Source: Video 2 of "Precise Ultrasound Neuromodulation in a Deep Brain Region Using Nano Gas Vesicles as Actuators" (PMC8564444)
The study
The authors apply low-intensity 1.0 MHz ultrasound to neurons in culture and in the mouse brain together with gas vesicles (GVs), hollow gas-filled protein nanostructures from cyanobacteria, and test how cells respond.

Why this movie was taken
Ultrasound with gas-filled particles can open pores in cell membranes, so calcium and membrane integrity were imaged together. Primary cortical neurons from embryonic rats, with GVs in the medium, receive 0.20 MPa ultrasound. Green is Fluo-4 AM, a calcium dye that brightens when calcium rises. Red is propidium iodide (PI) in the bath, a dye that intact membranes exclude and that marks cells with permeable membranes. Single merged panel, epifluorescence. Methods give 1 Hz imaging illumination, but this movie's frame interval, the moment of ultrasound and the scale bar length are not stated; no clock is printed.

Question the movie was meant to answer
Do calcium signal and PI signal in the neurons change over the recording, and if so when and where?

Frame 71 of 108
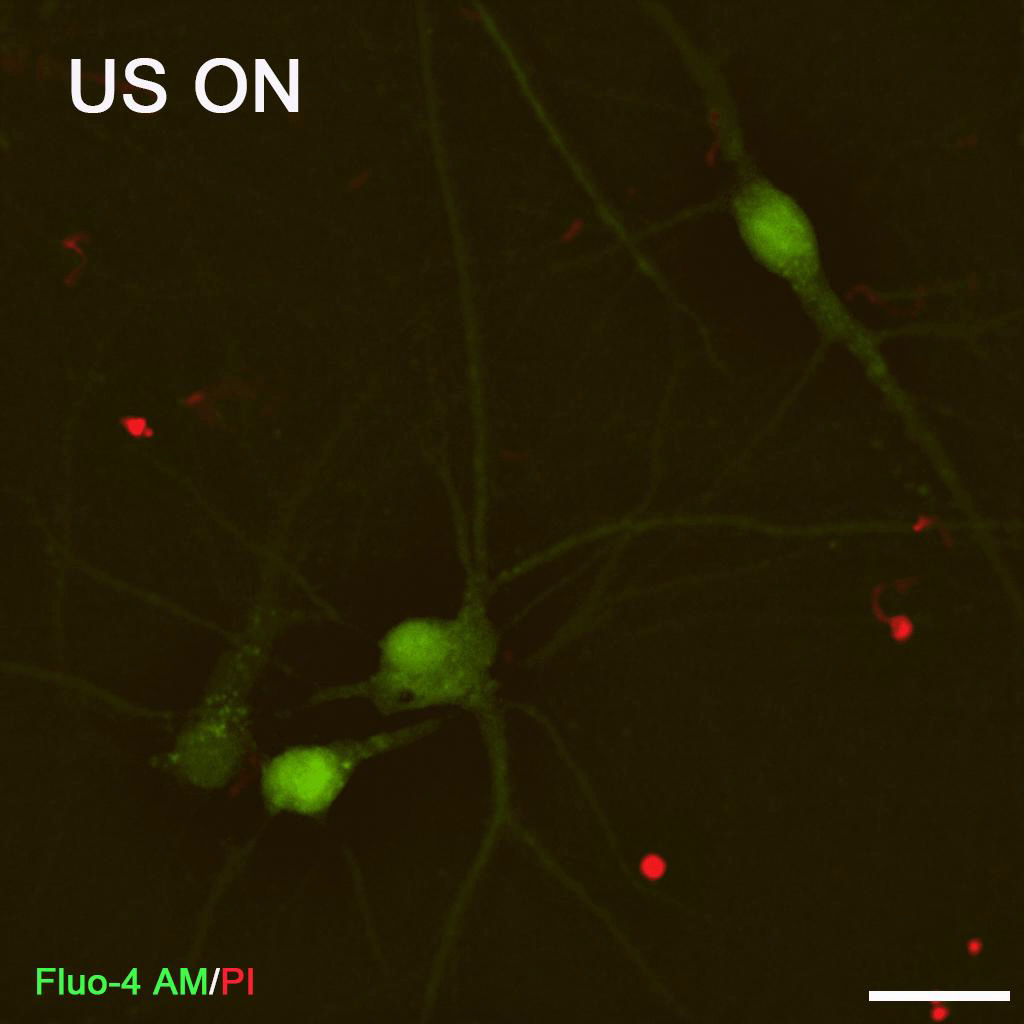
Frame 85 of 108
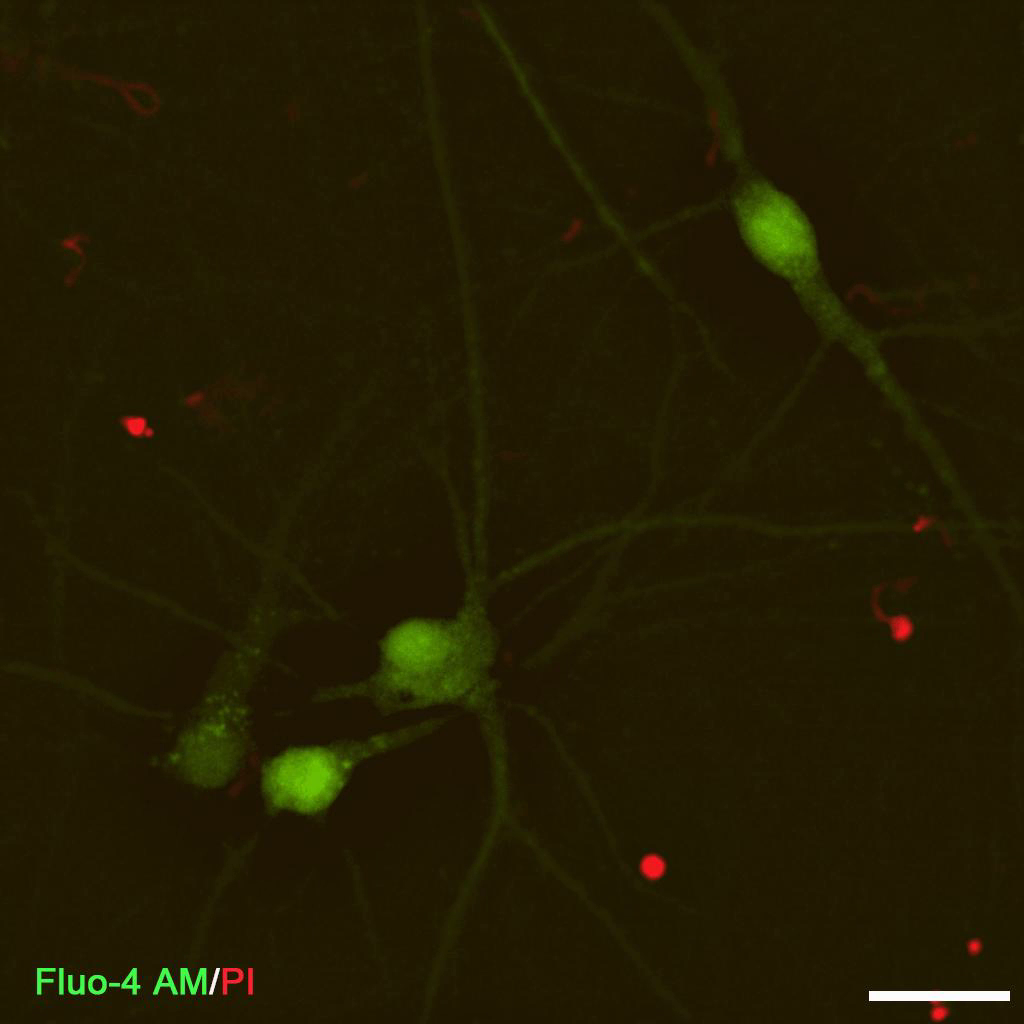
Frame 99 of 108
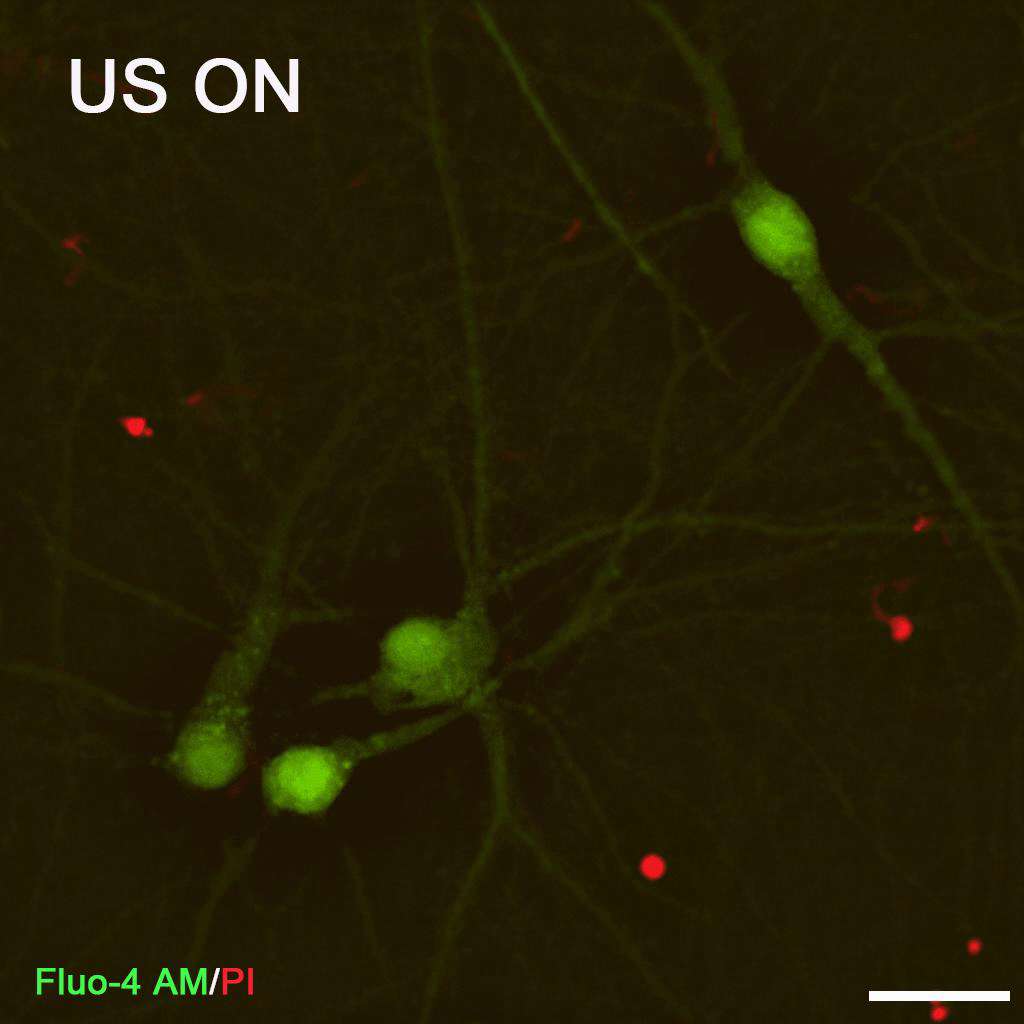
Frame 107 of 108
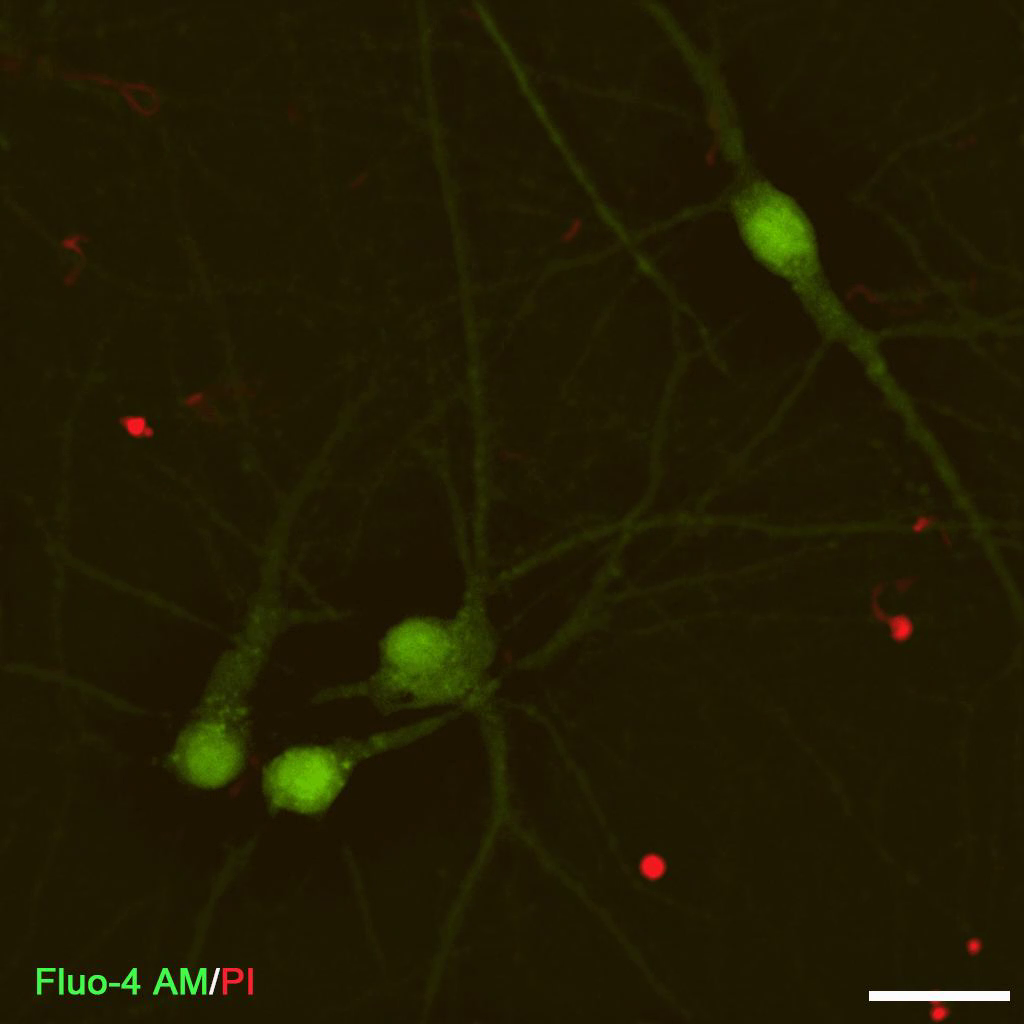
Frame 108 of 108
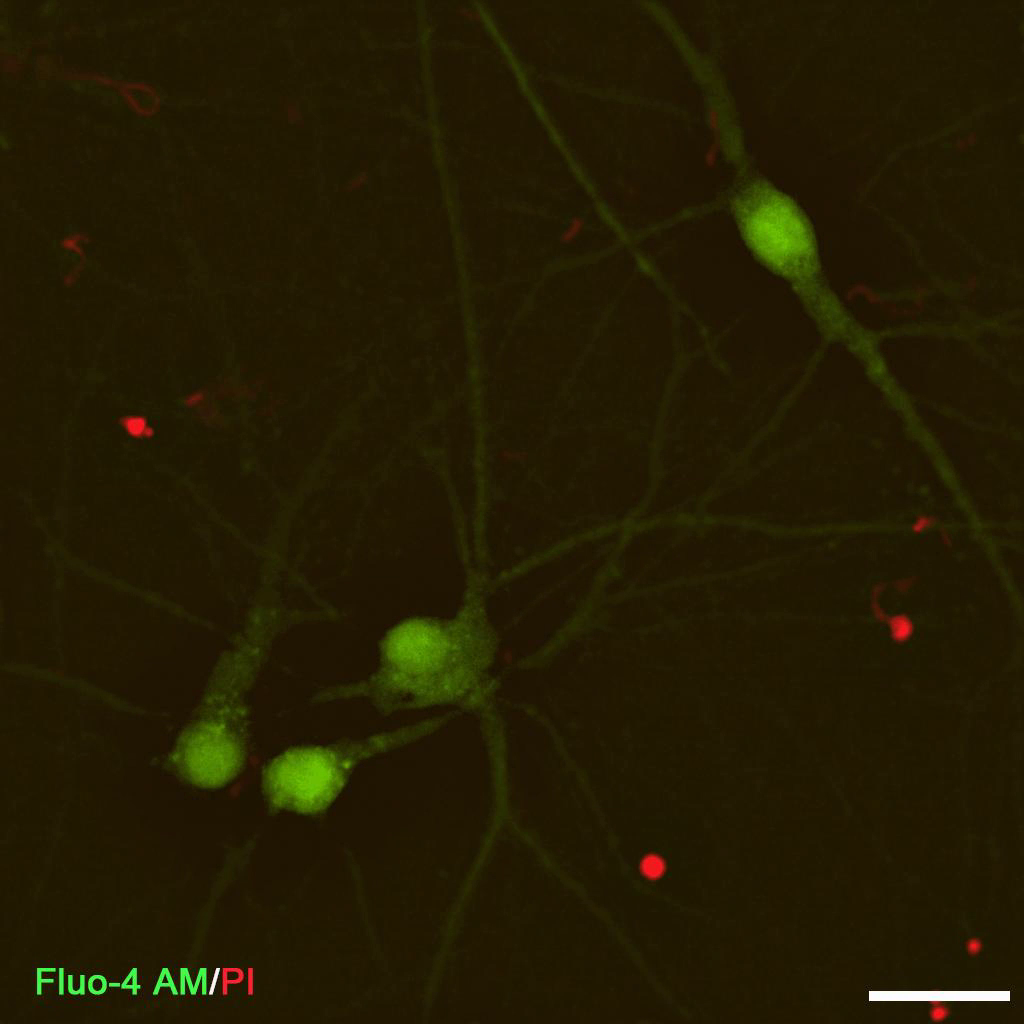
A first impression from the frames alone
One neuron progressively loses calcium clearance while its neighbour does not. Seen: this soma kept about a third of its rise one frame after exposures at frames 9 to 38, about three quarters at frame 78, and most at frames 96 to 105. It ends bright and even, with its specks partly masked, and frame 108 is almost unchanged from 107. The small round neuron next to it drifts down over the same late frames, so a field-wide gain or illumination change does not explain both. Inference: the cell may have reached a limit in pumping, exchange, mitochondrial uptake or buffering, or it may have entered sustained firing. It is a candidate early stage of calcium overload with the membrane still excluding PI. Shorter late exposure gaps contribute to the summation but do not easily explain the higher retention already seen at frame 78.

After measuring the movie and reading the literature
One neuron's calcium recovers ever more slowly
In one of four cultured neurons, calcium fell back more and more slowly after each ultrasound pulse and ended high without the membrane dye entering, but the movie cannot tell weaker calcium removal from longer-lasting calcium entry.

What cannot be tested comes first: this merged video has no voltage, no blockers, no raw calcium values and only three frames after the last labelled pulse. Whether the cell removes calcium more slowly or receives it for longer stays open.

What is seen is solid for one cell. In the left-hand small neuron the share of each rise left one frame later is about a third for events at frames 9-38 and reaches 0.78, 0.61 and 0.81 at 78, 91 and 96. Over 14 usable events of 20 the trend is strong (rho 0.89), and it is present by frame 65. It survives control for starting level, peak and the behaviour of distant neurites. From peaks near 80, the next frame reads 50 after frame 38, 57 after 65 and 62 after 91. The other three somata and the distant neurites show no significant trend by the same measure. The final level, near 103, exceeds the 65-67 predicted from neurite activity. Focus, drift, clipping and PI entry do not explain it.

Several measurements cut against the first reading. The neighbour is not a clean contrast: its floor tripled by frames 42-56 and rose further, so its calcium also failed to return, earlier and in a different form. The upper neuron and neurites across the field stay raised at the end. Frame 78 alone is weak evidence, because neurites stayed high too and the soma's second step was normal. Frame 82 shows field-wide input before its label. The soma still came back to about 35 by frames 88-90. Late pulses are 2-4 frames apart, so part of the plateau must be summation.

Video 1 gives a related but milder picture: raised pre-pulse levels in 18 of 18 regions, wider fifth than first responses in 12, narrower in 3, and no unreturning plateau. Its sensor and pulse spacing differ, and no control movie is available.

The paper plots summation and incomplete return in Fig. 2e and S2d and shows one cell without PI in Fig. 3a. The nearest outside report found no sustained accumulation with 20 s spacing and no GVs.

I commit to slowed recovery in this one cell plus summation, at about 60%, cause unknown. Overload is not supported. The deciding test is to space pulses evenly and image for minutes afterwards, with and without tetrodotoxin and with a mitochondrial dye.

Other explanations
1. Plain summation of crowded pulses plus prolonged field-wide drive, with unchanged recovery: about 25%. For: gaps of 3, 4, 2 frames; neurites above rest in six of six tiles at 106-108; soma and neurite retention correlate over 14 events (r 0.64, p 0.013); the paper plots summation at 3 and 5 s. Against: that correlation falls to r 0.35, p 0.26 without events 78 and 96, and the trend remains after controlling for it.
2. Nonlinear dye or display scaling: about 10%. For: merged, rescaled video, single-wavelength dye. Against: no clipping, matched levels still differ.
3. Early toxic calcium overload: under 5%. No PI entry and no follow-up; the paper reports no viability or caspase change in bulk, which would not reveal one cell.
4. Focus, drift, PI bleed: under 5%. A local shift of up to 1 px does occur, but five regions give the same trend.

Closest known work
Nearest opened: PMC8564444 (source): same preparation, summation and incomplete return; one trace per condition. Left as new: one cell's return slowing event by event while three others show no such trend.
PMC8789820 (opened, passages): ultrasound on cultured cortical neurons, calcium build-up and bursts; no sustained accumulation or irreversible perforation after repeated stimuli, 20 s spacing, no GVs. The present cell differs, with closer pulses and GVs.
PMC10673841 (opened, passages): pipette deformation of a single neuron gives calcium plateaus of about 42 s that spread. Same kind of slow plateau; other stimulus.
PMC9313431 and PMC11452489: not opened, search abstracts only: delayed calcium deregulation under glutamate, and plateau depolarisations in cultured neurons.

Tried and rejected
My first draft gave summation plus field-wide drive as the main cause; the partial correlations and the test in other cells went against that, so it is now a rival. I had also written 'about half' for longer responses in Video 1; the count is 12 of 18 wider, 3 narrower. Focus, drift, halo, clipping, repeats and PI bleed were rejected. A late-window decay fit (0.77-0.82 against 0.18-0.33) rests on 13 frames and trades off with base level, so it is not used as a rate. The upper-neuron region was misplaced in a check and corrected in a check.

